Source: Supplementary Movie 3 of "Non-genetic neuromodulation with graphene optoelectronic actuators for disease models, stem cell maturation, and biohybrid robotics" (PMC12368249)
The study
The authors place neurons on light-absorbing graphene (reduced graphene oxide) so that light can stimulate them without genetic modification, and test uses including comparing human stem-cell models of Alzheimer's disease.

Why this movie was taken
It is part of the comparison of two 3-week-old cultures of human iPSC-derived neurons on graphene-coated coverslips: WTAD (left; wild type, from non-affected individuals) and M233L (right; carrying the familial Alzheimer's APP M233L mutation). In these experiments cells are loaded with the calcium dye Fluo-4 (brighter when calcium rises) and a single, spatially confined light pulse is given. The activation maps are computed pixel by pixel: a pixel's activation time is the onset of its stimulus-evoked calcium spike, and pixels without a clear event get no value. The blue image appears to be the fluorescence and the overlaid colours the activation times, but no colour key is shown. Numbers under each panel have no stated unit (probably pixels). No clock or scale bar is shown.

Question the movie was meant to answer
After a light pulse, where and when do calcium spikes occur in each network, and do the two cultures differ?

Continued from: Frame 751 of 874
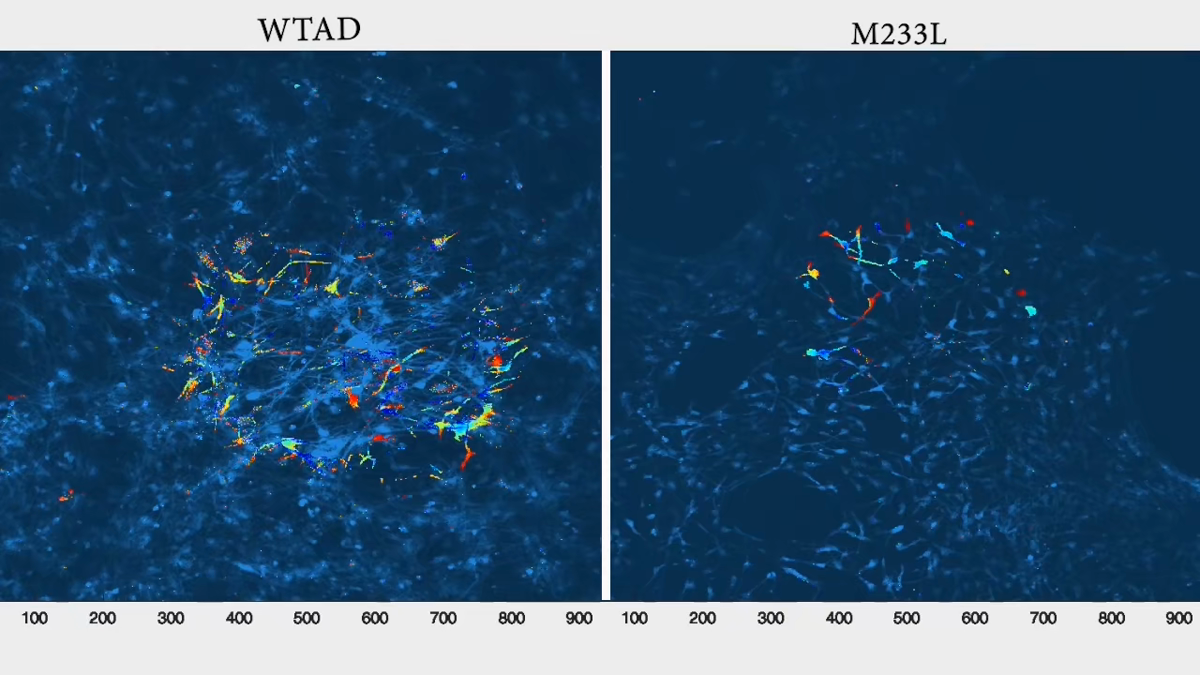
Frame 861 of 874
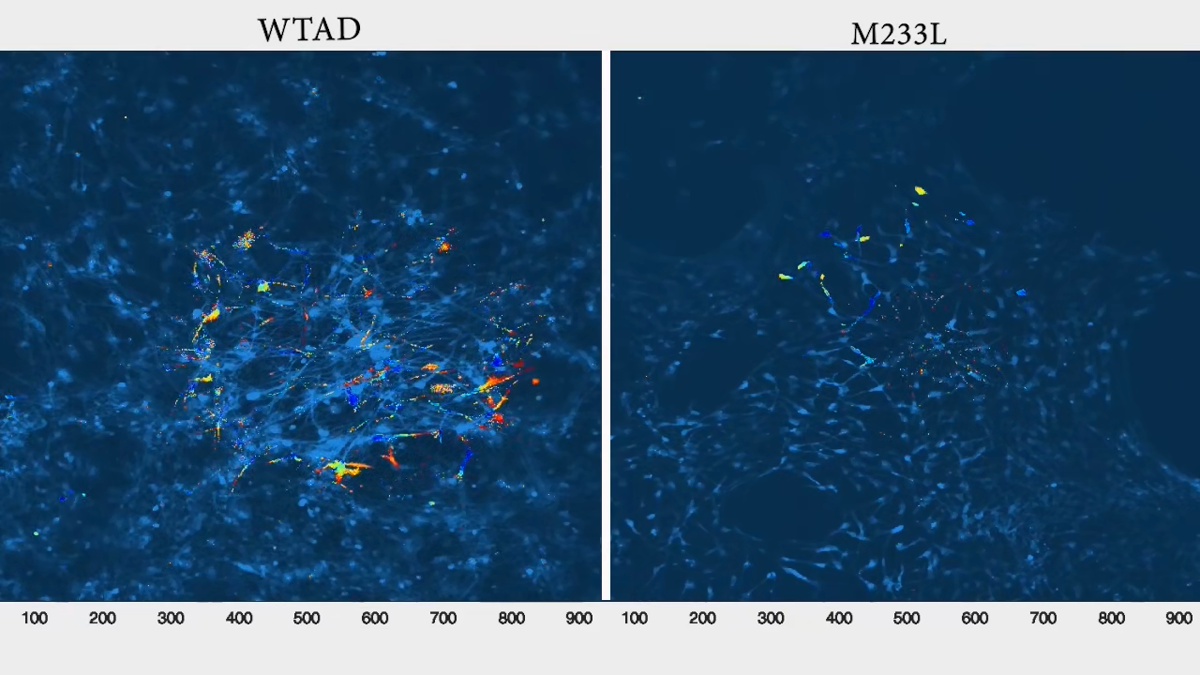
Both networks recruit late, local clusters, mostly WTAD along its lower and right margins. A lower-margin cell or cluster starts as a small site, swells into a broad patch and ages, and a neighbour to its right follows. A branched process at the right margin activates last and extends. This ordered filling again suits stepwise relay, or a slow messenger reaching cells of uneven threshold. Two compact cells on the upper left fire midway and age. The far-left site ages alone, but a small spot beside the lower-left site, and another farther down, activate after it, so a very local relay far from the main ring is possible, though coincidence could explain it.

In M233L, a cell joins the lower-left process early; two left-side cells and an isolated one above the ring follow midway. All then age, and the dense cells below stay unmapped.

By the end, fine specks of mixed onset age ring M233L's original centre without filling whole cells. Slight cell movement or slow calcium drift at cell edges is likelier than a second wave. WTAD's persistently speckled patches likewise suggest poorly defined onsets, so they are weak evidence for distinct late spikes.

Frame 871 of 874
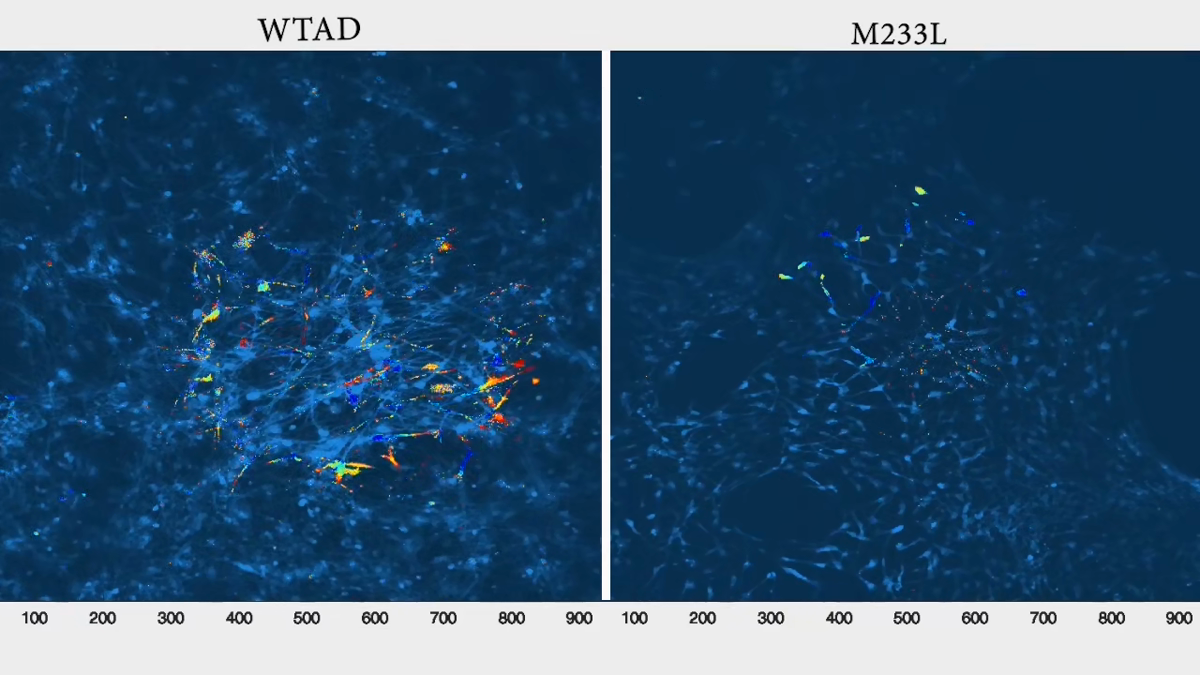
WTAD shows at most a few small new onsets over this short interval, and M233L shows none, so slow, intermittent firing persists without general spread. Near the left of WTAD's older zone, a compact, cell-body-like site fills in slightly from faint specks and persists. An onset was mapped there much earlier and its Fluo-4 has stayed raised since, so it is more likely a repeat rise, or a poorly defined onset, than a first response; no neighbours follow. The branched process at WTAD's right margin ages without clearly extending, and the lower-margin cluster ages in place.

In M233L, the isolated cell above the ring and those on the left only age. The dense cells below remain unmapped, and the specks around the original centre still form no coherent wave. Fluo-4 in its early-firing cells is now close to baseline outside the origin, whereas WTAD's remains clearly raised.

With the movie almost over, both cultures have responded from a local origin and spread outward in steps, but WTAD recruited a region about two and a half times larger and more continuous, while M233L's stayed sparse and lopsided. Differences in cell density, coupling or excitability could explain this; one culture of each cannot pin it on the mutation. Late WTAD activity also means the response has not clearly ended.

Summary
In this experiment, graphene absorbs a local light pulse and probably depolarises the cells above it; the resulting calcium rises brighten Fluo-4. Both networks begin at baseline (frame 1) and have responded from one local group of cells by frame 83. The front then moves outward, and by frame 203 the oldest onsets leave the map, turning each patch into a ring.

Between frames 257 and 481 the rings break up. Recruitment becomes local, with single cells or clusters activating at different times and thin processes often leading. WTAD recruits cells in nearly all directions. Near its origin, many sites carry a second onset (mainly frames 541–745), which looks like refiring behind the front; M233L shows very little of this. M233L recruits separate cells, mainly above and to the sides, with a nearly simultaneous group near frame 667. Few onsets are added by frame 871.

The slow, stepwise spread suggests cell-to-cell relay or a released messenger, rather than axonal firing alone. Times are frame numbers because the movie has no clock.

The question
The movie answers this partly. In both cultures calcium spikes start locally at almost the same frame and then spread outward (frames 83, 203, 423 and 667). By the end WTAD has mapped about two and a half times the area of M233L, and more evenly. M233L recruits fewer cells, with wide gaps, and leaves dense cells below silent. Its early front is narrower (frame 203), but its farthest cells later reach roughly as far as WTAD's in some directions (frames 423 and 871). Calcium also seems to recover differently: by frame 861, M233L cells that fired in frames 51–121 have lost most of their extra Fluo-4 signal (about 85%), while WTAD cells keep nearly half. The movie cannot give absolute speeds, shows no obvious M233L hyperexcitability, and cannot separate the mutation from cell density or culture-to-culture variation. In another study, Alzheimer's iPSC neurons had shorter neurites yet fired more (PMC6905854).

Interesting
1. The WTAD front slows to roughly a quarter of its early pace by frames 350–650, and M233L to about half, while mapped ages advance steadily throughout. A diffusing messenger such as ATP or glutamate would slow like this. In cultured astrocytes, a calcium wave slows as it passes from gap-junction spread near the stimulus to ATP diffusion farther out (PMC5640625). Confidence in the slowing is good, but not in its cause. Test with timed recordings, tetrodotoxin, glutamate-receptor blockers, apyrase or P2-receptor blockers, and gentle directed flow.

2. Fluo-4 rises behind the front and not ahead of it, then fades, more completely in M233L than in WTAD (frames 203–861). WTAD calcium may stay raised through continued entry, store release, repeated firing, poor clearance or light injury, and injury could itself release ATP. Confidence is good for the difference in this display, but display scaling is unknown and there is one culture of each. Test with raw Fluo-4 traces, a ratiometric dye, store depletion, a viability dye and light-dose controls.

3. M233L's dense lower cells stay unmapped while sparser cells above respond (frames 541–871), and their Fluo-4 does not rise either, so most are truly silent. They may be weakly coupled, less excitable, a different cell type, or out of the messenger's reach. The pattern is clear, but its cause is not. Test by moving the light spot there, applying potassium or ATP, staining for neuronal and glial markers, and comparing density-matched, isogenic replicates.

